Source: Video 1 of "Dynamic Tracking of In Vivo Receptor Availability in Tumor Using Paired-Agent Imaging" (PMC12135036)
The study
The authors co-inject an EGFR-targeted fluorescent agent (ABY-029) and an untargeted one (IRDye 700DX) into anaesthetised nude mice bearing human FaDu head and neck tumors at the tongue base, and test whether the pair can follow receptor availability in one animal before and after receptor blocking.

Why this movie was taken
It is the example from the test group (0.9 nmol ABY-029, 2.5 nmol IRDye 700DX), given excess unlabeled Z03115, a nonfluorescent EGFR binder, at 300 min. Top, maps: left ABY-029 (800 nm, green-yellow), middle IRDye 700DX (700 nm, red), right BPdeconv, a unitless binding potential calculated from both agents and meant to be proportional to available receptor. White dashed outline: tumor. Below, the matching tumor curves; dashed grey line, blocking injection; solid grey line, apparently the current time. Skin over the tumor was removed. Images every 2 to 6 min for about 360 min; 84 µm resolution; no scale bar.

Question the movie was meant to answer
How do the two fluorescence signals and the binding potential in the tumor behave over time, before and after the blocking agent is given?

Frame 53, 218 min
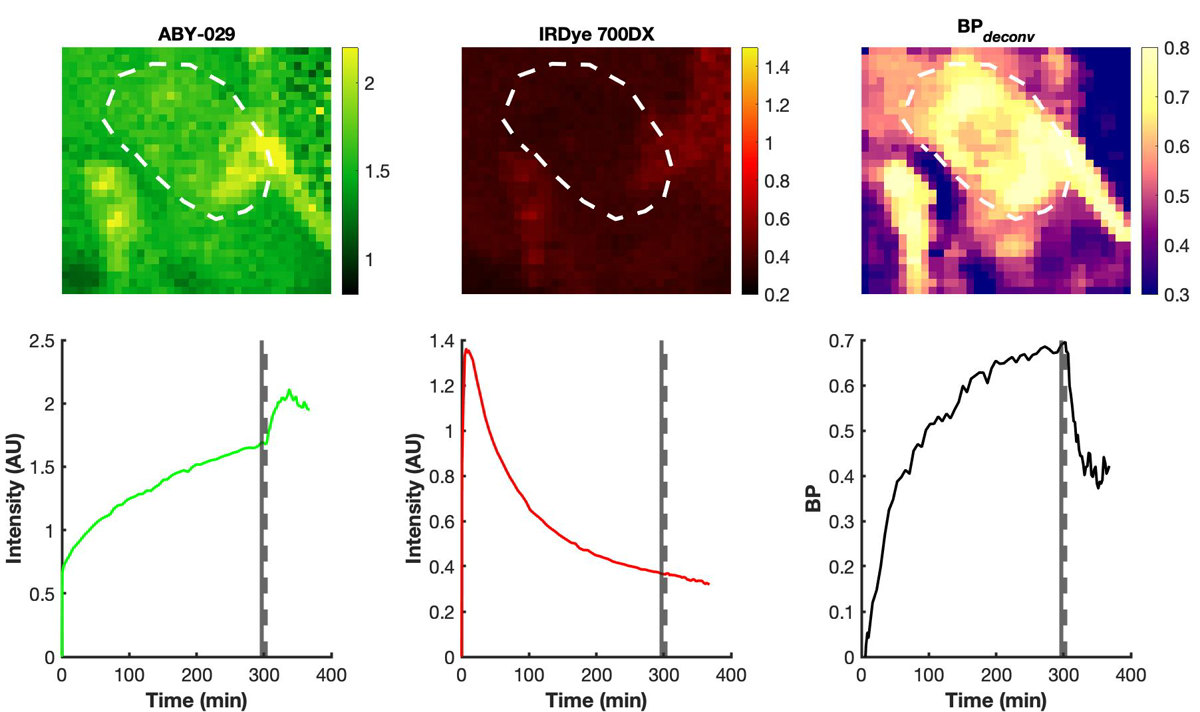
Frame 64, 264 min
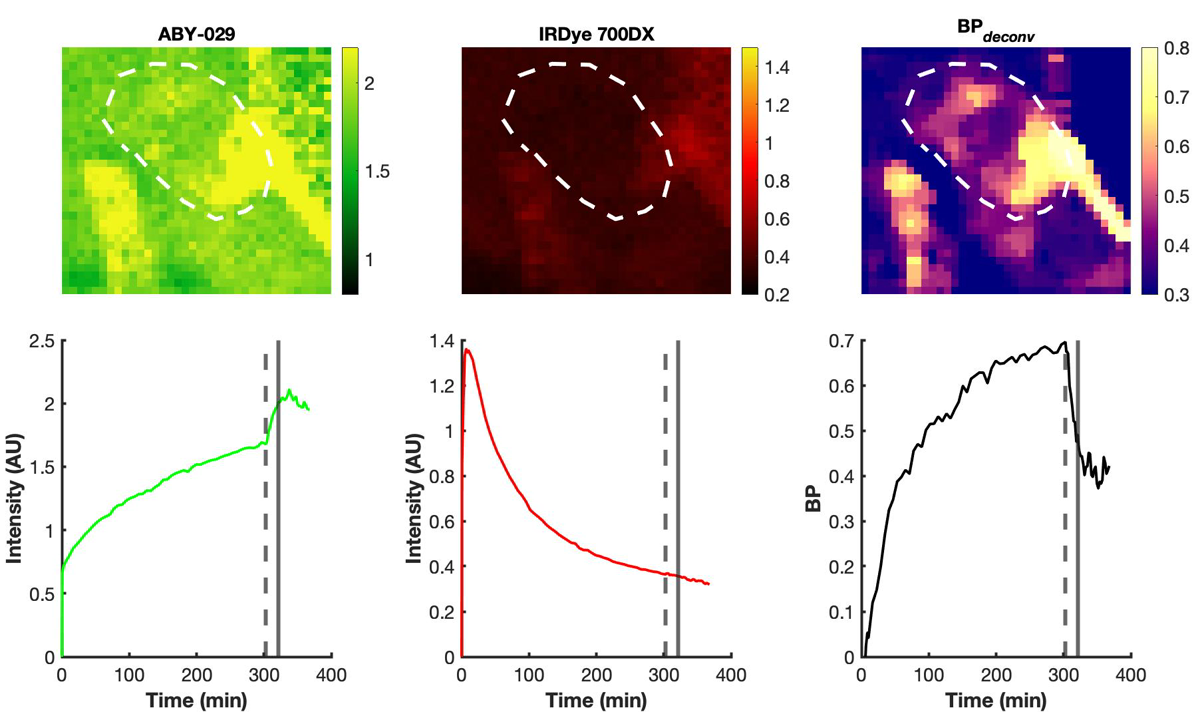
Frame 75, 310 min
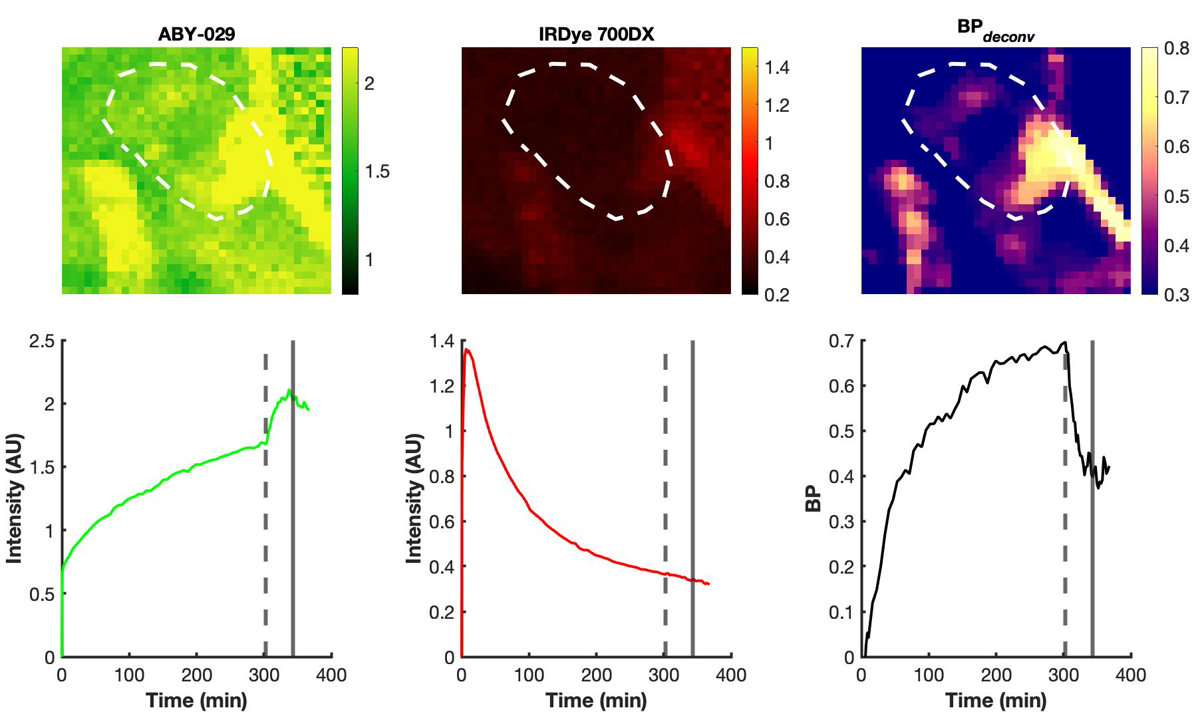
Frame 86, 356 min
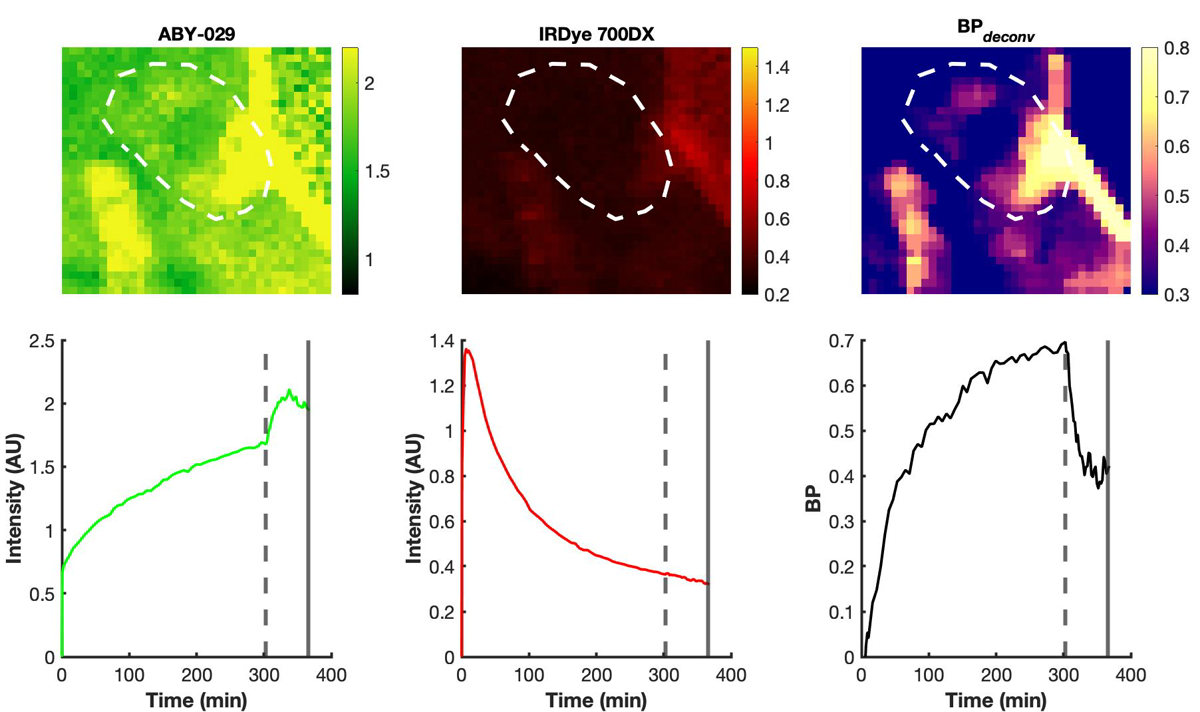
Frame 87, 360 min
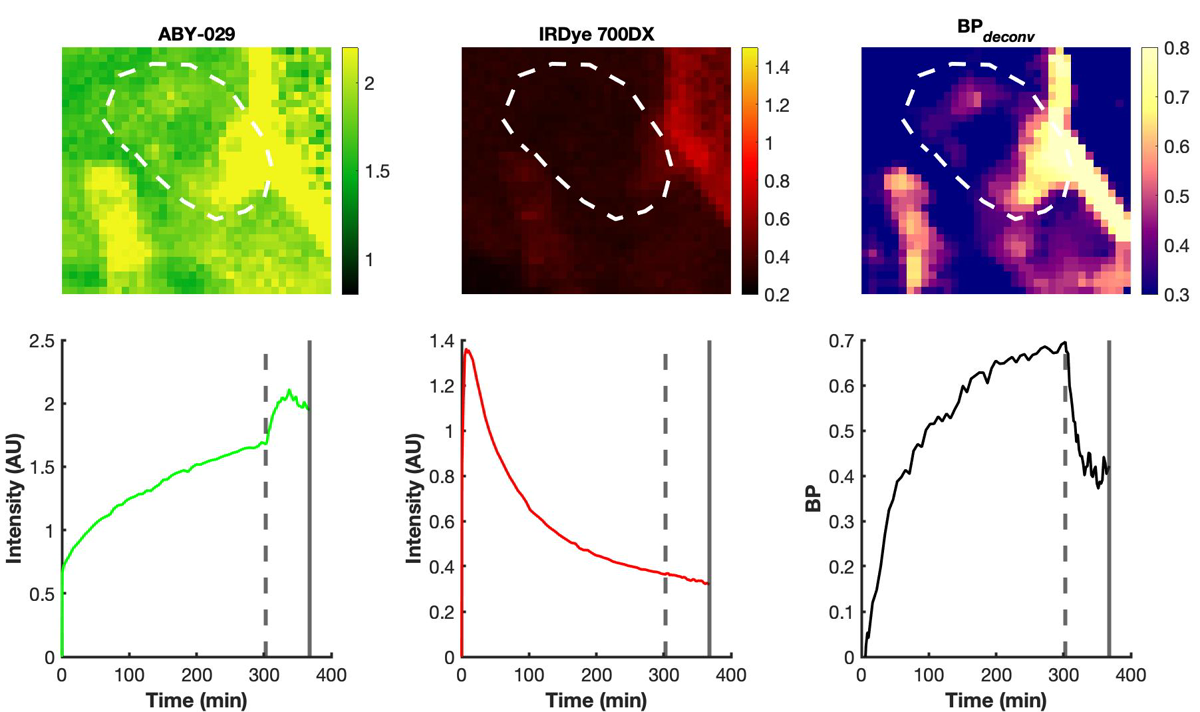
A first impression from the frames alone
An EGFR blocker makes the targeted agent rise across the field while the untargeted one keeps falling. Seen: right after the injection line ABY-029 turns upward, going from about 1.68 to 2.1 in roughly 40 min and brightening inside and outside the tumor. Tumor IRDye 700DX continues its smooth fall, and the vehicle mouse described in the notes shows no such rise. Inference: Z03115 probably evicts ABY-029 from normal EGFR-rich organs, perhaps liver, into blood, so normal organs act as a hidden depot that supplies the tumor. A change in plasma or renal handling specific to the affibody is an alternative: competition for kidney uptake would also affect ABY-029 and spare IRDye 700DX.

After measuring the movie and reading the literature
Blocker raises EGFR tracer across the whole field
When an excess of unlabelled EGFR binder is injected, the EGFR-seeking dye brightens in tumour and normal tissue alike; the paper already reports this and suggests the dye was pushed off receptors elsewhere in the body, which nobody has measured.

The cause of this effect is untested: nobody sampled blood, imaged the liver during the chase, or tried a nonbinding affibody, and the movies cannot supply those tests. What follows separates what is seen from what is inferred.

Anti-EGFR tracers bind normal organs as well as tumour. The movie shows a mouse already loaded with a targeted and an untargeted dye receiving an excess of unlabelled EGFR binder.

Seen: the targeted dye rises 20% in tumour and 24% outside, with half-rise near 310-312 min and a peak near 337 min, after injection at about 303 min. The untargeted dye shows no step and keeps falling in most of the field. In the tumour patch beside a moving edge it rises slightly, so the whole-outline map mean barely falls, although the plotted curve does fall. Frame times supplied with the movie are wrong. Part of the tumour map is clipped.

Of the two other movies, the human EGF mouse rises (11% tumour, 19% outside) and the saline mouse does not. In the paper's per-mouse plot, no Z03115 mouse lies visibly below zero in tumour or muscle, 8 of 9 EGF tumours rise, and vehicle mice stay near zero in tumour. One EGF tumour and one EGF muscle fall, and naive muscle rises without a significance mark.

Inferred, about 75%: excess ligand frees tracer from receptors in normal organs, or stops it rebinding, so more circulates. Naive and muscle data show that the tumour is not needed. Work with the same affibody found that unlabelled Z03115 cuts liver uptake while tumour, muscle and kidney rise, and a related affibody is said to leave a liver depot into blood. Against it, the rise shrinks with lower tracer dose after EGF but not after Z03115, and blood in the earlier study did not rise steadily with dose.

The reader's kidney alternative is weaker but not excluded. 'Supplies the tumor' goes beyond the data: binding potential falls here, though not in every treated mouse. The falling untargeted dye is a weak control for blood flow.

None of this is new. The abstract, results, Figure 2 and Table S1 report the rise and the discussion offers the same cause. Figure 1 and the text disagree on which blocker the naive mice received. What remains is a description of one mouse's pixels and a pointer to supporting biodistribution work, so I score it low.

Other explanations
1. Affibody-specific competition for kidney handling: about 8%. For: renal reabsorption of a HER2 affibody is said to involve its binding-site residues (PMC7321166); hEGF is also a small protein, and its effect is less consistent than that of Z03115. Against: with the same affibody, kidney uptake goes up when unlabelled Z03115 is given first; the hEGF mouse, which got no affibody blocker, also rises. The needed test, a nonbinding-affibody chase, was not done.
2. Blocked rebinding rather than active eviction: counted inside the best explanation; these data cannot separate them.
3. Changed blood flow or leakiness, above all with hEGF: about 10%. IRDye 700DX does not step up, but little may remain in plasma by 300 min (inference), so it is a weak control. PBS excludes volume and handling in 3 of 3 vehicle mice.
4. Brightening of the dye on release: about 5%. Does not easily explain a rise in muscle called EGFR-negative.
5. Display, gain or repositioning: below 2% for this movie. The plotted curve rises, the other channel has no step, PBS is flat, and group plots repeat it.

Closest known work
PMC12135036 (source, opened) is nearest: same observation, same leading explanation. Nothing biological is left as new; only per-pixel extent and inside/outside timing in one mouse, and the link to PMC6424230.
PMC6424230 (opened): same affibody, radiolabelled, head and neck xenografts. Unlabelled affibody lowers liver and raises tumour, kidney and muscle uptake. Differs: given before or with tracer, not as a late chase.
PMC6162391 (opened): related ZEGFR:2377; liver called a depot releasing affibody into blood. Differs: no chase.
PMC5646733 (opened): 15 ug EGF lowered liver and raised tumour uptake of EGF nanoparticles; 30 ug lowered tumour uptake. Differs: co-injected.
PMC5700124 (opened): unlabelled yohimbine raised total brain signal while binding potential fell. Differs: plasma-protein displacement.
PMC6494909 (opened): HER3 affibody liver sink blocked by trimer. Differs: co-injection; blood did not rise.
PMC7321166 (opened): drugs on renal affibody uptake; renal rival only.

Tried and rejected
Tested whether pixels with more tracer before blocking rise less, as local displacement would predict. It came out against that inside the tumour (rho +0.26 test, +0.22 hEGF, 20 min rise) and mixed outside (about -0.1 to -0.2 early, -0.4 late). The PBS tumour gives +0.66, so the test is not specific and supports nothing (the first attempt failed on missing values). Registration uninformative. First map script crashed, rerun in a check. The upper-right IRDye 700DX increase was set aside as a probable moving edge of foil or wrap. Searches for an earlier late-chase experiment with an EGFR tracer found none, within open-access titles and abstracts only.

